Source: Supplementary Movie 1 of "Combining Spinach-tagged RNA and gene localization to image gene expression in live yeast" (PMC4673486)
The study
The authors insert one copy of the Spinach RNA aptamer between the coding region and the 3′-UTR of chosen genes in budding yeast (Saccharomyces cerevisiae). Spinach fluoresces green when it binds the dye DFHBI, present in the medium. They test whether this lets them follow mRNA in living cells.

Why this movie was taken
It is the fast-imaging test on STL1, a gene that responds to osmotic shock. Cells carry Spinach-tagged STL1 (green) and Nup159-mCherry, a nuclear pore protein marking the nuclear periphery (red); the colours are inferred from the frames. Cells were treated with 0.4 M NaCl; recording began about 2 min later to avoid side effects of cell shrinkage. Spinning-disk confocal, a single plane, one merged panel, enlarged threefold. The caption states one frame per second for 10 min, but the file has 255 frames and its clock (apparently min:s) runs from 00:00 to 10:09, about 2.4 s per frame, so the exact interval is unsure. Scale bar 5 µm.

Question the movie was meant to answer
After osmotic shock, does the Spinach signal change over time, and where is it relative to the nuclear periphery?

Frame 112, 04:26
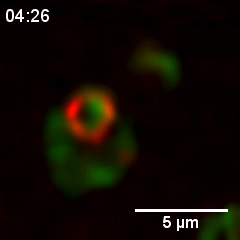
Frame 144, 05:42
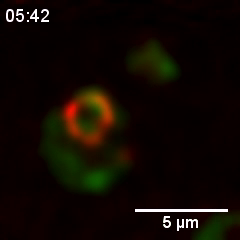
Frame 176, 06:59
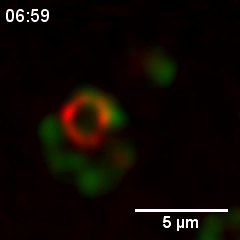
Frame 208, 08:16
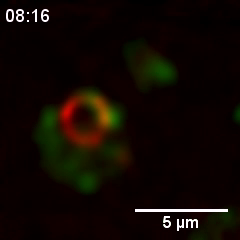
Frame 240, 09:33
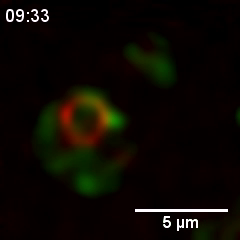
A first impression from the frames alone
Spinach signal crosses from the inner to the outer side of one pore sector over about a minute. Seen: Spinach signal lines the inside of the Nup159 line at frames 124-144, coincides with it at frames 153-160, and bulges outside it at frames 167-182, while ring size and the brightest Nup159 cluster stay put. Established: one mRNA crosses a pore in well under a second, so this cannot be one molecule in transit. Inference: it could be a population of STL1 message shifting from pre-export queueing to post-export retention, restricted to one sector. If real, this is spatially biased bulk export in a living cell from single-aptamer transcripts. A dye-binding body sliding from above the nucleus to beside it would look the same in one plane.

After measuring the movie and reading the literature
Green RNA signal shifts outward at one nuclear flank
In the one salt-shocked yeast cell that can be measured, the green RNA signal on one flank of the nucleus shifts from inside to outside over about a minute, but a separate patch also stays on the rim, and whether RNA crossed the pores there or a second patch appeared outside cannot be decided.

The claim needs a z-stack of the cell, untagged and export-blocked controls, and more than one event. None is available, so crossing of the pores is untested. What can be tested is the geometry in 1 of 1 measurable nucleus.

The paper's Fig. 2a follows the nuclear STL1 dot in this same cell from 210 to 285 s and stops. The finding concerns the next minutes.

The outward shift is there. With the Nup159 ring fitted in each frame, the green centroid on the right flank moves out 5.10±0.45 px (about 0.27 µm) between frames 124-143 and 167-186, while the Nup159 line there stays at 18-19 px. The upper-right sector moves 3.6 px and the top 1.4 px; elsewhere changes are small or inward. Repeated frames, green saturation and bleed-through do not explain it. A rightward channel drift is unlikely, because the bottom green patch moves left.

It is not the whole signal crossing. Averaged images resolve a patch on the rim at the top, present from about frame 121 to 248, and a second patch, first resolved at frames 161-168, about 60° away and already outside the line. The outside rises from 16 to 80 and later 116 grey levels, more than the inside loses.

Whether the second patch came from inside is open, and the tests disagree. Two fixed Gaussians describe the right-flank profile better than one moving peak in 4 of 5 transition windows. But mixing the measured early and late profiles does worse than a moving peak in 5 of 5, so extra signal sits at the pore line during the transition. It could be material passing, or the skirt of the top patch; I did not test this in 2D.

The second patch may be exported STL1 message: the paper reports nuclear signal first, cytoplasmic later. But green cytoplasmic patches exist from the first frame, untagged cells keep weak green with the dye, and the authors warn that single-plane dots vanish out of focus. A patch entering the plane beside the nucleus would look alike. Movies 2 and 3 show no such shift by eye, but as projections they cannot test it.

I put two overlapping signals at about 55%, transfer through one flank at about 25%, a patch sliding or changing focus at 15%, and artefact at 5%. The general order is published; what remains new is a description of one flank of one cell.

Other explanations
1. Local transfer through one sector with retention outside it, about 25%. For: outward shift confined to 0-80°; extra signal at the line in transition (profile mix fails 5 of 5); inside falls as outside rises for part of the time. Against: the top patch does not cross; outside gain exceeds inside loss; two fixed Gaussians do better in 4 of 5; no flux measured.
2. A patch moving in z or sliding around the nucleus, or nuclear motion past a patch, in a single plane, about 15%. For: ring drifts about 18 px and its width falls from 6.4 to about 5.2 px over the movie; the authors say the dot often vanishes out of focus. Against: in frames 144-182 the sampled ring radius (18.4-19.2 px), width (5.05-5.55 px) and right-sector Nup159 peak are steady, and ring drift is 2-3 px against a 5 px centroid shift. A patch entering the plane beside the nucleus is not excluded.
3. Channel drift, bleed-through or denoising, about 5%. Against: bleed-through is low (G/R 0.01-0.11 at the 1st-25th percentile in bright red); the bottom green patch moves left, not right, over this interval (x 98 to 90). The left sector is a weak control because little green is left there after subtraction. Single-frame shapes vary and should not be read closely.

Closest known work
Nearest: PMC4673486 (source, opened). Same: same cell, nuclear STL1 dot first and cytoplasmic signal later. Left as new: only a description of one flank of one cell after 285 s; no new mechanism.
PMC6572782 (opened, passages): smFISH counts of nuclear and cytoplasmic STL1 at 0.4 M NaCl, fixed cells, no envelope position in the passages read. PMC4198930 and PMC8583845 (reviews, opened, passages): docking, transport and release, with remodelling at the cytoplasmic face; no minute-scale sector-restricted transfer in what was read. PMC9537521 (opened, passages): directional RNA passage in single pores in mammalian cells. PMC3682539 (opened, passages): Hog1 and pore basket in stress export. Live single-mRNA studies at the yeast envelope that I recall were searched for, not found and not read; they are only leads.

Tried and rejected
Repeated frames: none. Green saturation: none in sampled frames. Red bleed-through: low, and subtracted. Rightward channel drift: not supported, the bottom green patch moves left. Fixed early/late profile mix: rejected, worse than a moving peak in 5 of 5 windows; two fixed Gaussians better in 4 of 5; together not decisive. Other movies: a green spot on one nucleus in Movie 2 stays at (161-166, 172-175) px in 14 of 14 sampled windows, frames 9-113. Literature: no match for sector-restricted bulk export in yeast in the searches made, in the openly licensed set only.

